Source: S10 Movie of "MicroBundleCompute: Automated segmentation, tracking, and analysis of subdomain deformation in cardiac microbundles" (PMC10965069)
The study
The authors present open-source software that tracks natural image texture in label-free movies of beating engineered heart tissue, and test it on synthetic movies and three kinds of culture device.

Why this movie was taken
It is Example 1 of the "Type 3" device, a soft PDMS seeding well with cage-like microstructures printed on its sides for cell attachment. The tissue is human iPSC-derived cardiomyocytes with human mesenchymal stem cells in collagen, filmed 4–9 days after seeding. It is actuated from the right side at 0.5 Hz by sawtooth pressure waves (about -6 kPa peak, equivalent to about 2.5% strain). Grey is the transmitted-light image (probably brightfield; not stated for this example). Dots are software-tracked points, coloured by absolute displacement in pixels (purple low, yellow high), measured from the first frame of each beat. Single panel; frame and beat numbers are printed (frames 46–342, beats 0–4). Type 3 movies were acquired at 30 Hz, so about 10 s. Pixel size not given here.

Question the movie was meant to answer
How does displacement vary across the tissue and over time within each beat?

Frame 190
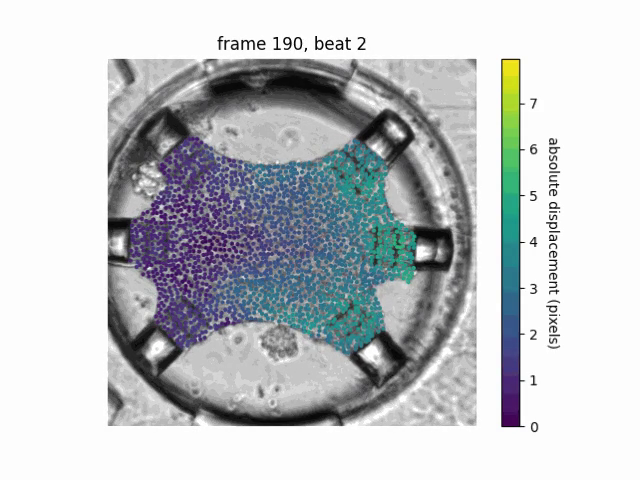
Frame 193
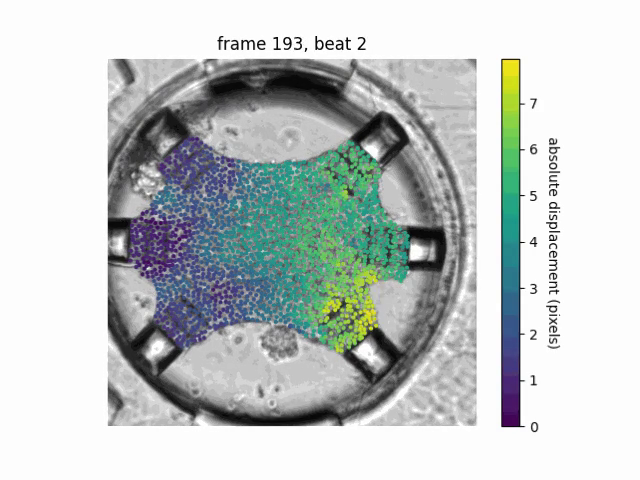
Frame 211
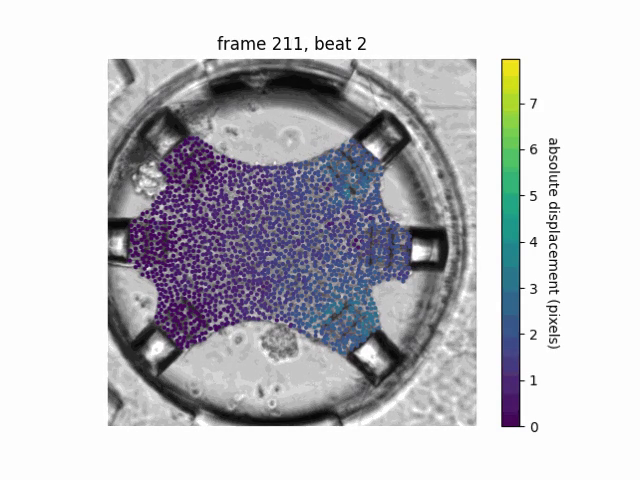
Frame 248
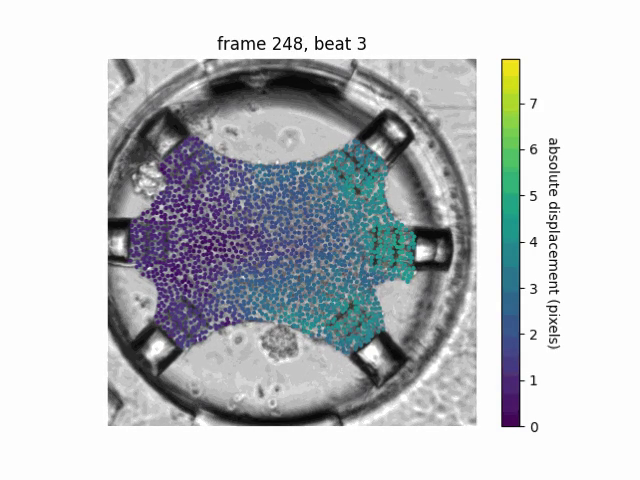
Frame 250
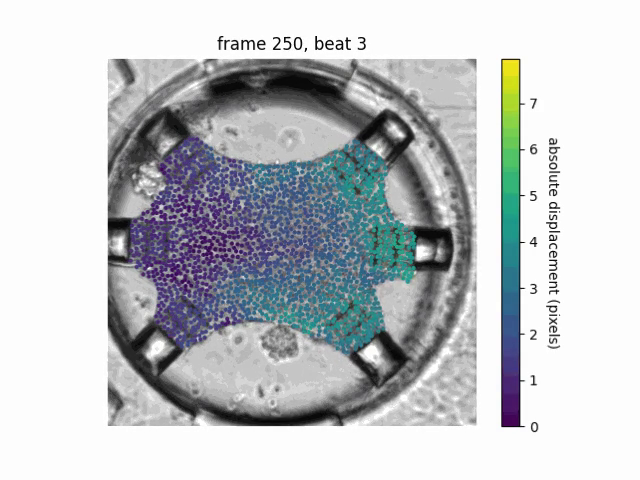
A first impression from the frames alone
The concave free edges flatten outward during contraction, which the cages coming together cannot explain alone. Seen (notes, and displaced edge bands at clock frames 190, 248–250 and 307–310): the long edges bulge outward while the opposite diagonal lobes converge. Geometry: if an edge kept its length while its end cages approached, it would curve in more deeply, and converging lobes would also carry it inward. Uniform in-plane contraction would tend to deepen the edges too. Established: in adherent sheets, edge curvature reflects line tension along the edge against tension in the interior. Inference: cells along the margin may shorten more strongly than the interior pulls inward, probably because they align with the edge. Sideways widening of a shortening, nearly incompressible sheet, or edge rolling, are rivals.

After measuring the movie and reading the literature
Heart tissue's curved edges flatten with each beat
In one small sheet of lab-grown heart tissue, in all four beats where contraction could be separated from the pump's release, the two long inward-curved free edges moved outward by about 1 to 2.5 micrometres as contraction began; why they do so is not yet known.

What was not tested comes first. Nothing here images cell alignment, collagen, depth or force, so the cause of the edge motion is inferred. The one available test of a specially contracting margin came out mixed.

What is seen is solid, in one tissue. The sheet hangs between six cages with two long concave free edges. A pump stretches it slowly and releases it every 60 frames, while the cells beat about every 58 frames. In beats 1-4 contraction therefore leads release by about 3, 5, 6 and 8 frames, with the stretch still held. In 4 of 4 such windows the mid upper edge moves outward 0.7-1.3 display pixels and the lower 0.6-0.9 (about 1-2.5 um), the edge ends move inward, and the concavity becomes 3-7% shallower. Lobe convergence supplies about 30-50% of that loss of depth; the outward motion is separate. Raw texture in the companion movie agrees, and sham windows give 0.04 px or less. Tracking matches the colour scale at r about 0.99. Beat 0 also flattens but cannot be separated from release.

Edge arcs shorten 0.2-0.8% at nearly fixed chord, so the first reader's refutation test is not met. Slow stretch of about 1% changes width by less than 0.2%, whereas contraction with under 1% edge shortening widens the middle by 0.9-1.5%. This argues against passive sideways widening. The release comparison is weaker: width gains during release were 1.14, 0.72, 0.47 and 0.13%, and only beat 4 has contraction largely complete beforehand.

The reader's mechanism, margins shortening more than the interior pulls, is partly supported. In mid-span, shortening and transverse stretch are larger near the edges than in the upper core. Against it, over the full chord the upper edge shortens no more than the midline in 4 of 4 beats, though the lower edge does, and transverse strain is not a simple rim effect. Contraction of the whole sheet with a preferred cage-to-cage direction fits as well. Mid-tissue projected area grows, so uncurling or thinning out of plane remains possible.

It does not generalise: of three other tissues one widens (Type 1, about 1-1.8%), one swings sideways with slight or no narrowing (Type 3 Ex. 6), and one narrows by up to 8% (Type 2).

The figures inspected show displacement size without direction and only beat 0; Fig 1 and the full text were not read. The nearest opened paper covers contractile surface fibres shaping slowly growing tissue. What is left as new is the beat-by-beat flattening in this one cardiac sheet.

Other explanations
1. Out-of-plane motion, rim unrolling or flattening of a curled cross-section: about 0.25. For: projected area in the mid-tissue increases; single focal plane. Against: widening reaches deep into the interior. Untested, not excluded.
2. Sideways widening of a shortening, nearly incompressible sheet: about 0.12 as main cause. For: Type 1 tissue widens while it shortens; release windows in beats 1-3 also add 0.5-1.1% width. Against: in contraction-only windows widening exceeds shortening (4 of 4), and ramp gives a width/length ratio of 0 to about 0.25. The cleanest release (beat 4, ratio 0.04) is one beat, and contraction may already be relaxing then.
3. Lobe convergence alone: under 0.05 for the outward mid-edge motion, since the lobes move inward while mid-edge moves outward; but it supplies about 30-50% of the loss of depth.
4. Tracking, colour or whole-image artefact: under 0.03.
5. Pressure actuation: under 0.05; flattening leads release by 3-8 frames.

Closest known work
Nearest opened: PMC9832972 (passages): theory that contractile fibres in the surface of a growing tissue set its equilibrium curvature (extended Young-Laplace). Same: boundary tension against the interior sets shape. Differs: slow growth of fibroblast/osteoblast tissue, no twitch. Left as new: outward motion and flattening of the free edges within single beats of a six-anchor cardiac sheet, separated in time from passive stretch, in one tissue.
PMC5067607 (abstract only): attachment boundaries steer contraction of actomyosin gels; reconstituted, no beats.
PMC11653763 (abstract only): matrix stiffness and alignment affect contractility in fibre-matrix cardiac microtissues; edge motion not checked.
PMC10965069 (source, passages and figures): displacement size and along-column strain only.
Searches covered PMC titles and abstracts only; the device papers cited by the source were not found there.

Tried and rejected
Rejected as main cause: colour artefact, frame drift, release-driven motion, lobe convergence alone, and passive sideways widening (the last with less certainty). Tested and left open: margin shortening more than core (checks disagree for the upper edge). Discarded: Ex. 6 tracking that included the colour bar or cut off the tissue, repeated; one failed run. Background points near the device wall moved 1-2.5 px at release and are not still references at peak. Could not be run: staining, depth imaging, edge fits in Type 3 Ex. 2 (no movie supplied), last source-text search.

